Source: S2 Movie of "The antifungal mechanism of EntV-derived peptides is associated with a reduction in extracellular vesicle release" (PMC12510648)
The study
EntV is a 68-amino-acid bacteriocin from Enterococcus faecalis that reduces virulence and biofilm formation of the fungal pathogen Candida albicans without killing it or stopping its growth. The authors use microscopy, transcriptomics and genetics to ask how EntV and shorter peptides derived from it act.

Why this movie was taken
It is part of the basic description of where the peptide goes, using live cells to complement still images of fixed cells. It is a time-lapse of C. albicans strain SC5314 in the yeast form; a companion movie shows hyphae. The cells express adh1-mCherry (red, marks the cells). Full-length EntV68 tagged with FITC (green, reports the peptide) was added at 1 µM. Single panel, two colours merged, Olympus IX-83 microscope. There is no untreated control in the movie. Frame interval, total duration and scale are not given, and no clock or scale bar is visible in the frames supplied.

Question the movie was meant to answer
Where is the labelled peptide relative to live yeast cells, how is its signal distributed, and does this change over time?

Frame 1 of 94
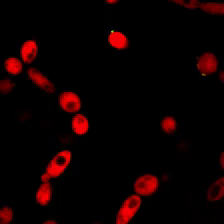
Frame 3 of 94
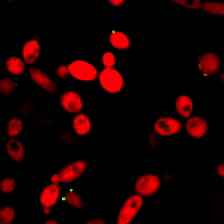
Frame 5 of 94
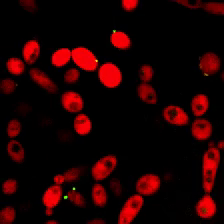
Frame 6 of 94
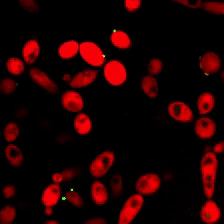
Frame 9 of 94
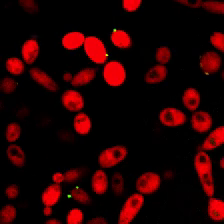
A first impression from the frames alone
EntV68 deposit sits at a future bud site and stays at the mother-bud neck. The spot occupies one pole from frame 1. Around frame 46 a bud emerges right next to it and grows to nearly mother size, while the spot stays in the crotch and does not ride outward. Candida bud sites often lie at poles near earlier scars. The spot may therefore sit on old, chitin-rich or exposed-glucan wall (birth or bud scar), or on a wall region being prepared for budding. New bud wall apparently inserts beside it without displacing it. This is one clear cell, so coincidence is possible.

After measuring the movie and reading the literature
Fixed peptide spot beside, not at, a bud
One bright speck of the labelled peptide stays in the same place on a yeast cell while a bud grows nearby, but it sits to one side of the bud and its neck, and the few other specks in the movie show no link with buds.

The decisive tests of this idea, a scar stain, a bud-site marker, depth information and many cells, cannot be run on these files. The test that can be run, spot position against bud position, came out against it: 1 of 5 spots on 3 spot-bearing budding cells lies within 32 degrees of a bud.

What is seen is one real case. The spot on the upper-centre cell is present in 94 of 94 frames, while control positions give none. It keeps its place on the mother, 117-126 degrees from the centre, before and after budding. A bud appears at about frames 46-49 and grows to the mother's imaged size, leaving the spot behind.

The placement was misread. The bud emerges on the long axis, at about 150 degrees; the spot is 27-32 degrees to the side. It lies 5.5-6.3 pixels from the centre of a neck about 5 pixels wide, so it is outside the neck, on the mother's shoulder. The growing bud overhangs that shoulder and makes a crotch.

Other cells show no link. A second cell has a lasting spot almost opposite its daughter and makes no bud there. A third, small cell buds between its spots. Three other buds emerge with no spot in the crop. A hyphal lateral bud also lacks one. If spots were random, at least one of five would fall within 30 degrees of a bud about 60% of the time in the image plane, so the single case is uninformative.

I favour a deposit on existing mother surface plus coincidence, at about 70%. A scar beneath it remains possible: yeast expose glucan at scars, and both well-measured spots lie off a pole by a similar angle, which I count against my reading. The authors report that initial tests with an exposed-glucan marker were negative. What the spot binds, and why it stays, is untested.

Nor are yeast spots stable in general. Of nine tracked, five are long-lived and four appear or fade, possibly through focus, so the paper's phrase 'appearing and disappearing' holds too. The paper, in what I read and viewed, does not relate spots to buds. The nearest mechanism paper opened is PMC9765427. What is left is small: one EntV68 spot followed through a complete bud emergence and kept by the mother. Limits: one plane, no scale or clock, saturated red early, few spots.

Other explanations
1) Old bud or birth scar near the pole (about 18%). For: C. albicans yeast expose beta-1,3-glucan at scars and lateral foci (PMC9765427); spots in two cells are subpolar. Against: authors say initial assessment with markers including exposed beta-glucan was negative (data not shown in the figures I opened); foci in Fig 1 look scattered, not scar-restricted (visual only). Untested here: no scar stain.
2) Wall being prepared for budding (about 2%). For: spot is there before the bud. Against: bud is 27-32 deg away; second cell makes no bud at its spot; three buds have no spot.
3) Vesicle or secretion site linked to budding (about 5%). For: paper proposes vesicles as the target. Against: this spot does not move or change with the bud; vesicle dye is absent from this movie.
4) Spot above or below the neck, or adhering debris (about 5%). Depth cannot be tested. Free particles do appear briefly (frame 70); a debris particle stuck firmly to the wall would look the same as a bound deposit.

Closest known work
Nearest opened: PMC12510648 (the source; same movie, surface puncta, no bud-site analysis). Nearest for the suggested mechanism: PMC9765427 (opened, passages): beta-1,3-glucan exposed at bud scars and punctate lateral foci of SC5314 yeast; differs in using Fc-dectin-1 on fixed cells, with no EntV and no budding time-lapse.
PMC8775328 (opened, passages): Dectin-1 binding at mother bud scars in yeast.
PMC6078311 (opened, passages): fungal protein Rbe1p at budding sites with WGA overlap.
PMC5333355 (keyword check only): FITC-PuroA live imaging; no relevant passage found.
PMC9562342 (keyword check only): EntV structure; no localisation found.
Not opened: PMC6606811, PMC11077972, PMC6882867 (seen).
Left as new: only that some yeast EntV68 spots persist on the mother, in one clear case through a whole bud emergence. Not a bud-site target.

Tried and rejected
Considered the wider claim 'EntV68 spots on yeast are stable'; rejected. Of 9 spots tracked on 5 cells, 5 are long-lived: upper cell 94/94 frames; right cell lower spot in all 94; second cell 81/82 from frame 13 (and 9 of the first 13); left cell dim, to frame 89 with gaps; cluster cell left spot 75/76 from frame 19. Four are not: cluster top spot fades 229 to 11 (frames 55-94), cluster right and centre spots first exceed threshold at about frames 57 and 72, right cell upper spot is lost after frame 41. Focus change may explain these, since red also dims. So the paper's 'appearing and disappearing' also holds in this movie.
Failed measurements: a check tracks mostly lost their cells (wrong starts); a check watershed worked for the second and cluster cells and most of the left cell, not the right-hand cell. A check stopped with an error after the first cells and was rerun as a check. Three of six bud-site crops were ambiguous or off target and not used.

